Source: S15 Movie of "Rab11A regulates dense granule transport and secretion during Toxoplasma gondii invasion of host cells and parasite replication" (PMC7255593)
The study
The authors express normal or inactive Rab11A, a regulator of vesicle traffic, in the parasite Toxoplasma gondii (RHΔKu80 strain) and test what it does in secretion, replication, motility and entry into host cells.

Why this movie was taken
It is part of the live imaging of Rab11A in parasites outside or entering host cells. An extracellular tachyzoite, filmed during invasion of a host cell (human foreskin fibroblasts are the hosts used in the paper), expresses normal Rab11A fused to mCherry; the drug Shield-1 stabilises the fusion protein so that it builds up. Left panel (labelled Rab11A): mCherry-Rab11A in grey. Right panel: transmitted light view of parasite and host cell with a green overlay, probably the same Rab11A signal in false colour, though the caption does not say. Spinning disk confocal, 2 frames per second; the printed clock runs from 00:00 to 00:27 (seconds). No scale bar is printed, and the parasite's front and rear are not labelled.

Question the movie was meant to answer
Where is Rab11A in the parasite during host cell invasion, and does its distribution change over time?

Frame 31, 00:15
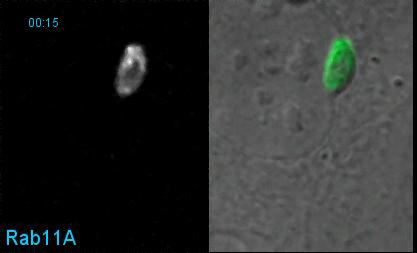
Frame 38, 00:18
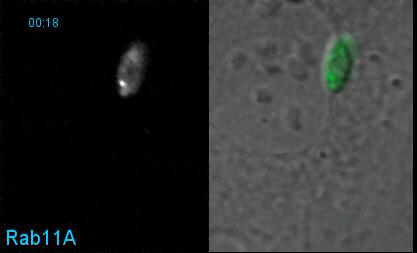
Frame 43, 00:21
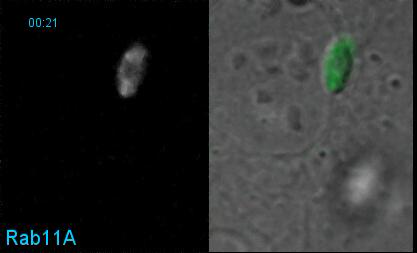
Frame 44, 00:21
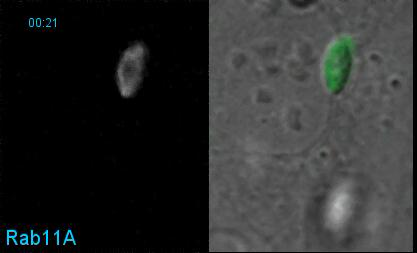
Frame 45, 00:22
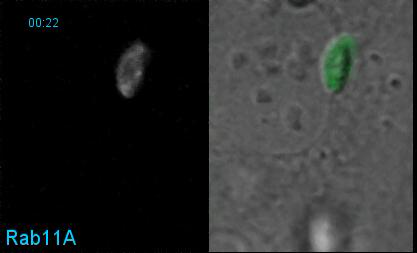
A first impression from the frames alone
Internal layout swaps sides, as if the parasite had twisted about its long axis after entry. Seen: at frames 27-31 the nuclear hole lies toward one flank, with the pre-nuclear spot and the strongest part of the cap toward the other. At frames 47-55 the hole lies toward the opposite flank, and the cap and the frame 54 foci have also changed sides. The outline hardly moves. Host nucleoli suggest that focus at 47-55 has returned close to that at 30-36, so the swap is not simply the focal shift of frames 38-45. An earlier swap may occur between frames 17-19 (hole on one side) and 22-28, during the last part of entry. Known: tachyzoites have been reported to twist at the end of invasion, which helps pinch off the host membrane and seal the vacuole. Inference: the side-swap of several structures together may be such a twist. If so, some apparent appearance and loss of Rab11A pools (the rear spot, a cap becoming a bar) is the cell turning through a thin optical section. The notes mention only a slight roll.

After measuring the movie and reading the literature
Toxoplasma appears to roll over after entering cell
In the one parasite filmed entering a host cell, the dark nucleus-like hole, bright Rab11A spots and body curve change sides together twice while the outline stays in place, as expected if it rolls about its long axis, a twist already described at the end of Toxoplasma invasion.

What cannot be tested comes first. This is one parasite in one optical plane, without a nuclear or host membrane marker, so rotation is inferred, and neither its cause nor a link to vacuole sealing can be examined.

The side-swap itself is real, twice in the one invading parasite (1 of 1). Measured against the parasite's own outline, the dark nucleus-like hole sits left at frame 17 (-0.37 of the half-width), right at frames 23-37 (about +0.2 to +0.3) and left again at frames 47-55 (about -0.27). The signal ahead of it does the opposite, the rear spot changes side, the cap returns only to the midline, and the bow of the body reverses. The late image matches the mirror image of the earlier one at 0.96-0.98, against 0.81-0.83 unmirrored.

Focus is the serious rival. About half of the second swing falls at two focus steps, and only about 40% in the defocused frames between them. Within those frames, however, the hole still drifts across the midline (Spearman -0.79, p 0.02) while host texture shows no focus trend. The first swap happens with host texture as steady as between undisturbed blocks (0.95 against 0.96). Organelle movement alone would not reverse the bow, although part of that reversal coincides with a focus step. A whole-pattern correlation proved sensitive to axis placement and was set aside. I put a roll of roughly half a turn, twice, at about 80%. Its direction is unknown.

No other movie of the paper is described as showing invasion. Of six settled parasites in S1, none ended reversed, but two lost their starting pattern.

The source paper does not mention rotation. Fig 6B contains the first swap without comment and stops before the second; Fig 7 and S5 Fig show fixed cells. Its panel times appear to be frame numbers, so real timing is uncertain about two-fold.

The motion is known: the nearest paper I opened, PMC9181098, says tachyzoites end invasion with a twist, citing Pavlou et al. 2018, which I could not read. What may be left is the double turn and a caution for this movie: a rolling cell carries off-centre pools through a thin section, so changes in cap shape or side need not be Rab11A traffic. The rear spot appears at frame 21, within the first roll, so arrival and rotation cannot be separated here. Fast z-stacks with nuclear and host membrane markers would decide.

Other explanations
1. Focus difference with a stationary parasite (about 12%, for the second swap). For: steps at 37-38 and 46-47 carry about half of the hole swing, with mean signal 100 to 69 and 65 to 92. Against: drift through the midline without a DIC focus trend; first swap with steady focus; the late image is nearly a mirror of the earlier one. Not excluded without a z-stack.
2. Nucleus and vesicles moving inside a non-rotating parasite (about 6%). For: the nucleus is squeezed at entry (PMC6893294 abstract). Against: the second swap is after entry, and the bow reverses, though partly at a focus step.
3. In-plane swing, drift or segmentation error (about 2%). For: axis shifts of 2 px or tilts of 6 degrees remove the sign of the whole-pattern correlation. Against: host-fixed, midline-referenced hole position gives the same two reversals, and host drift is 0.3 px or less.
4. Real Rab11A redistribution. May coexist (rear spot appears at frame 21, fades at 50-55); it does not by itself move the hole or bend the outline.

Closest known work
Nearest opened: PMC9181098 (passages read). It states that the free tachyzoite makes a peculiar twisting motion to terminate invasion within a vacuole, and suggests an actomyosin torque, citing Pavlou et al. 2018, Cell Host Microbe ('Toxoplasma Parasite Twisting Motion Mechanically Induces Host Cell Membrane Fission to Complete Invasion within a Protective Vacuole'), which the search did not return and I did not open. Same: species, stage, motion, end of entry. Left as possibly new: two reversals in one parasite, the first before the rear is fully in, and their effect on how this Rab11A movie is read; whether the 2018 paper already shows the former is unchecked.
PMC6893294 (opened by word search, a check: no match for twist, rotation or torque in the body): nuclear passage, relevant to rival 2. PMC5101828: host membrane tunnel rotating myosin-mutant parasites, a different event. PMC9613666, PMC11934331, PMC12549874, PMC13440885 (word searches): nothing on a twist at the end of entry.

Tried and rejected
Intensity-weighted cap and basal centroids barely moved; peaks were used instead. Whole-pattern asymmetry correlation lost its sign with axis shifts of 2 px or tilts of 6 degrees; a midline-referenced hole position replaced it. The bow jumps sign at the 37-38 focus step, so it does not time the second turn. An earlier start (frames 30-37) is suggested by asymmetry and bow but not by the hole (rho -0.14), so it is not claimed. Direction of rotation could not be obtained from one plane.

